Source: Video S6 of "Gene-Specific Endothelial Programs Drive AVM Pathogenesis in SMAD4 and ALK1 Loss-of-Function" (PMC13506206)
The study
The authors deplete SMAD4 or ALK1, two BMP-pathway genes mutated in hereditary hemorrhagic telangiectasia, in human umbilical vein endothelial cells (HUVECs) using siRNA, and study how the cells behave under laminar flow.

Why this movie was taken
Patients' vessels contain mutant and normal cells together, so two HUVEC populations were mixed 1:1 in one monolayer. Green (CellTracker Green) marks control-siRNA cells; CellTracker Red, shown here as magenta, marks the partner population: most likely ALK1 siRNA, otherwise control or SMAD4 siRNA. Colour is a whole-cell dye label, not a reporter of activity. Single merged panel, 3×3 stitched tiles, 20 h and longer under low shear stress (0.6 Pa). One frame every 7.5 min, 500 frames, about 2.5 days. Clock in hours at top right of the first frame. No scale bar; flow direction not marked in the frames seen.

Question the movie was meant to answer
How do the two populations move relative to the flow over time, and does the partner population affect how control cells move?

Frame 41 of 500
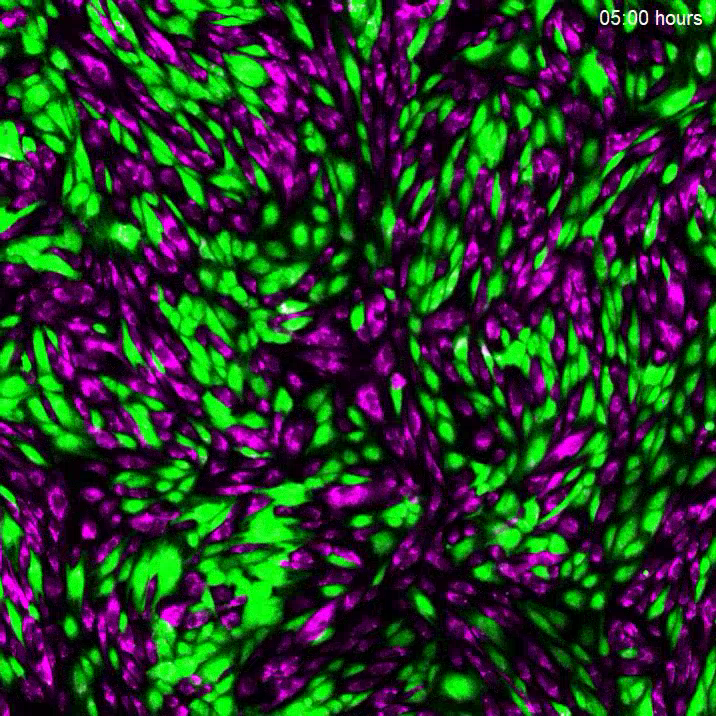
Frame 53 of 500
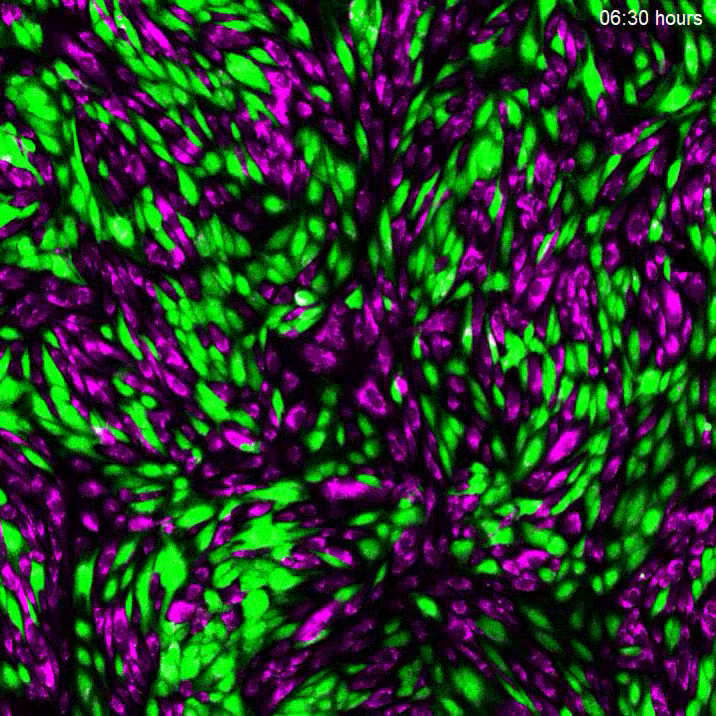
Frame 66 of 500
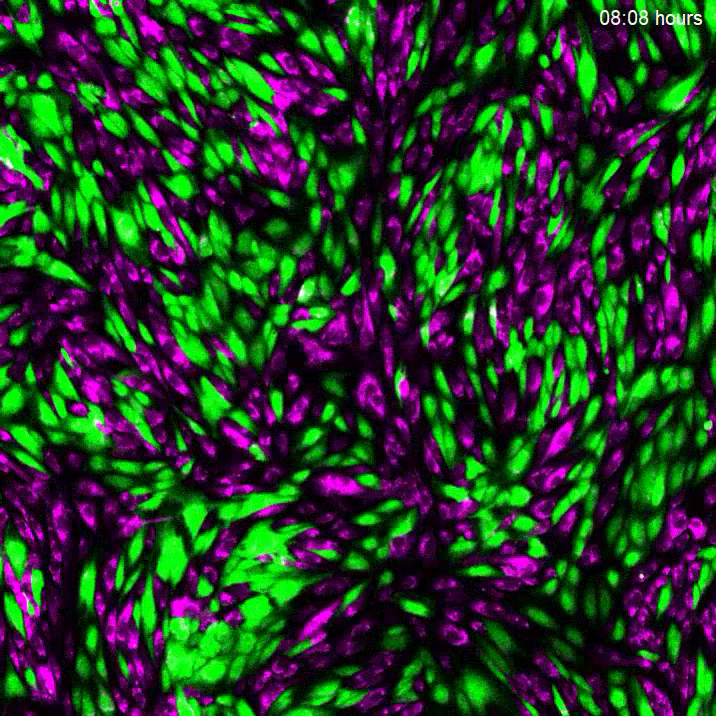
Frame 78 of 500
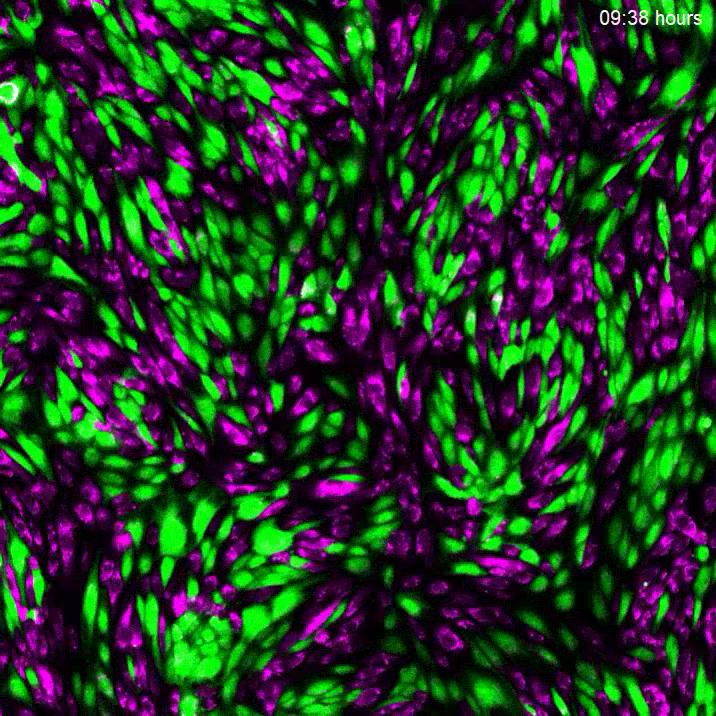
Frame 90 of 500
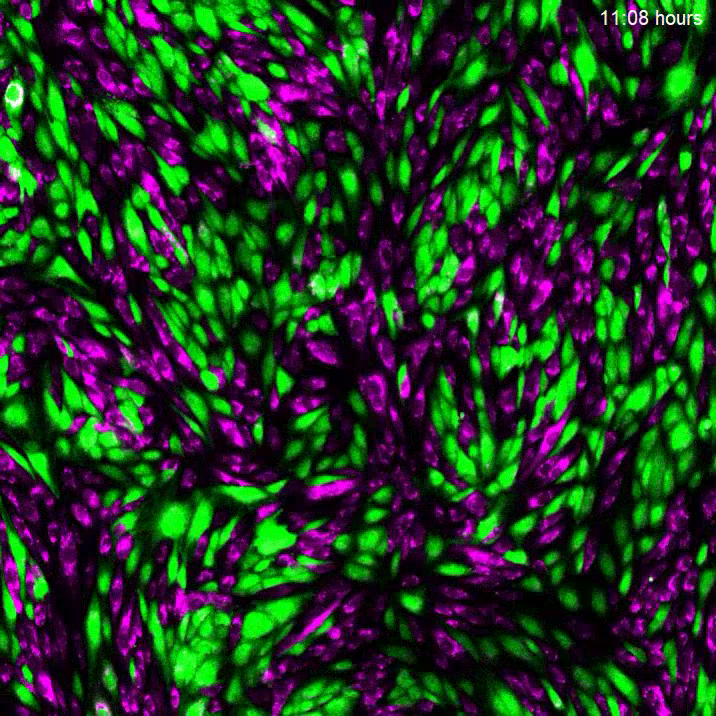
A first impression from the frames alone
Cells pass through two orientation states: aligned without travel, then travelling without alignment, then realigned along the course. Control alignment rises from near 0 to about 0.6 by 19 h while net drift stays near zero. It falls to about 0.25 at 44 h, when roughly nine in ten tracked cells already share a travel direction, and recovers to about 0.55 on a new axis within about 10 degrees of the course. The first axis lay roughly across the later course. Orientation and directed migration therefore look like separable responses with different clocks. Known work reports misaligned or perpendicular HUVECs at low shear, but an ordered switch from one axis to the other through a disordered yet directional state is not explained by the background. The inference is that an early tension- or shear-driven nematic order must dissolve before front-rear polarity can reorganise cell shape.

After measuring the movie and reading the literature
Cells first align across flow, later along it
In one mixed sheet of vessel-lining cells under weak flow, cells first lined up across the presumed flow axis while milling back and forth, then began drifting together in one direction, and over about a day their long axes turned, unevenly across the sheet, toward that course.

A sheet of control and partner endothelial cells under weak flow changes orientation twice over 62 h. Control cells start with no common axis, gain a near-vertical axis of about 95 degrees with order 0.54 by 18-22 h, sink to 0.28 at 38-44 h, and return to 0.50-0.52 at 155-156 degrees. Bootstrap intervals do not overlap and a second method agrees. A fixed speck excludes stage drift. The observation is real and its numbers are nearly right. But the full sequence occurs in only 1 of 3 mosaic movies, and static controls, flow direction, Golgi polarity and replicates are missing, so its cause is untested.

"Aligned without travel" is really milling: cells move about 4 px/h with little net drift and lean weakly along the first axis in both directions. "Travelling without alignment" is partly an effect of averaging. Close neighbours stay partly aligned at the minimum (0.52-0.58, from 0.74) while distant cells lose agreement (0.26 to 0.03-0.05), and local motion follows the local axis above a shuffled null. Against this, patch coherence halves without recovering and coarse defects rise from 3-4 to 12; angles at 44 h are broad and single-peaked. The sheet seems to rotate unevenly, with some true loss of local order.

The rule that order must dissolve before polarity can reorganise shape is not supported. Net drift starts at 24-29 h, while order is 0.42-0.53. Direction came first in 48% of the 62 patches that reach both states, with no median lag. In the likely control:control movie an oblique axis precedes drift and turns with no dip. In the likely siSMAD4 mix, cells already travel while lying across their course; order then dips to 0.08 and rises to 0.89. What survives in these three movies is that orientation and directed migration keep separate clocks, in no fixed order.

Nuclei in the likely control monoculture settle near the same 95-degree axis to 45 h, while likely siSMAD4 nuclei turn horizontal. The across axis thus appears in 3 of 6 recordings; that flow causes it is inferred.

The paper reports migration onsets that fit these movies, but in the passages read orientation is given only for monocultures at fixed times. Figures were unavailable; the one supplement holds blots. Perpendicular HUVECs at low shear, separate control of orientation and polarity, a disordered passage between axes and a dip in order are published. What remains new is the switch at constant low shear, in two movies of different conditions.

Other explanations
1. Old order must dissolve before polarity can reshape cells (first reader): about 12%. For: local coherence and defects worsen at the minimum, and S5 dips to 0.08. Against: drift begins at 24-29 h while S is still about 0.42-0.53; of the 62 of 121 patches that reach both states, direction came first in 48% (median lag 0 h, p = 0.3; 47 of 121 never stably orient); likely S4 realigns with no dip; likely S2 goes parallel with no across phase. 
2. Continuous rotation of one axis with no loss of order: about 8%. The axis moves continuously, but the dip in S is significant and local order falls. 
3. First axis set by chamber, seeding or crowding rather than flow: about 20%. Against: S is near 0 at 0 h in every movie and builds over hours; near-95-deg axis in 3 of 6 recordings. For: no static movie exists, 3 of 6 recordings do not show it, and likely S4 differs (about 130 deg). 
4. Active-nematic ordering with a passing rise in defects: compatible with the preferred reading, not separable here. Defects 9 > 3-4 > 12 > 6 on a coarse 62-px grid resemble PMC12518141; one small field. 
5. Stage drift, fading or segmentation artefact: under 3% for the main sequence.

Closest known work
Nearest overall: PMC7960671 (opened; same laboratory): at low shear with physiological VEGF cells lie perpendicular at 24 h, and orientation and polarity are said to be controlled by different mechanisms. Same across-flow state and separability; endpoint only, no later switch. 
PMC4337723 (opened): HUVECs after 16 h align with flow only at about 10-20 dyn/cm2 and are misaligned or perpendicular outside it; 0.6 Pa = 6 dyn/cm2. Same first axis; endpoint only. 
PMC9165505 (opened): parallel and perpendicular states with identical upstream polarity, and a disordered intermediate when shear is switched. Differs: shear was changed (1.4 and 8 Pa), perpendicular was the high-shear state, junctions were lost. 
PMC12518141 (opened): order of aortic endothelium under flow rises, dips and rises again over up to 64 h with non-monotonic defects. Same dip; in the passages read, no across-flow first state or migration timing. 
PMC11741317 (opened): preprint of the source, same migration result. 
PMC7005002 (title and abstract only): lymphatic cells perpendicular to flow. 
Left as new: the switch from the across axis toward the course at constant low shear, timed against onset of drift, in 2 movies of different partners.

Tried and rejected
Raw red segmentation (puncta; replaced by blurred red plus structure tensor). First three-movie batch ended without results and was rerun in parts. Direction-before-orientation, patch by patch: 48% of 62 patches here, 14% of 102 in likely S4 (orientation earlier by about 20 h, inflated because its first axis already lies near the final one), 62% of 121 in likely S5 (median 3 h). With equal tolerances the lag was 0, -6 and -2 h here, and 0, 0 and 1 h in S5, so no patch-level lead is claimed. All three mosaics end tilted at about 155-167 deg; chirality and camera angle cannot be separated. Individual cells were not tracked; the nine-in-ten figure was checked with image windows.

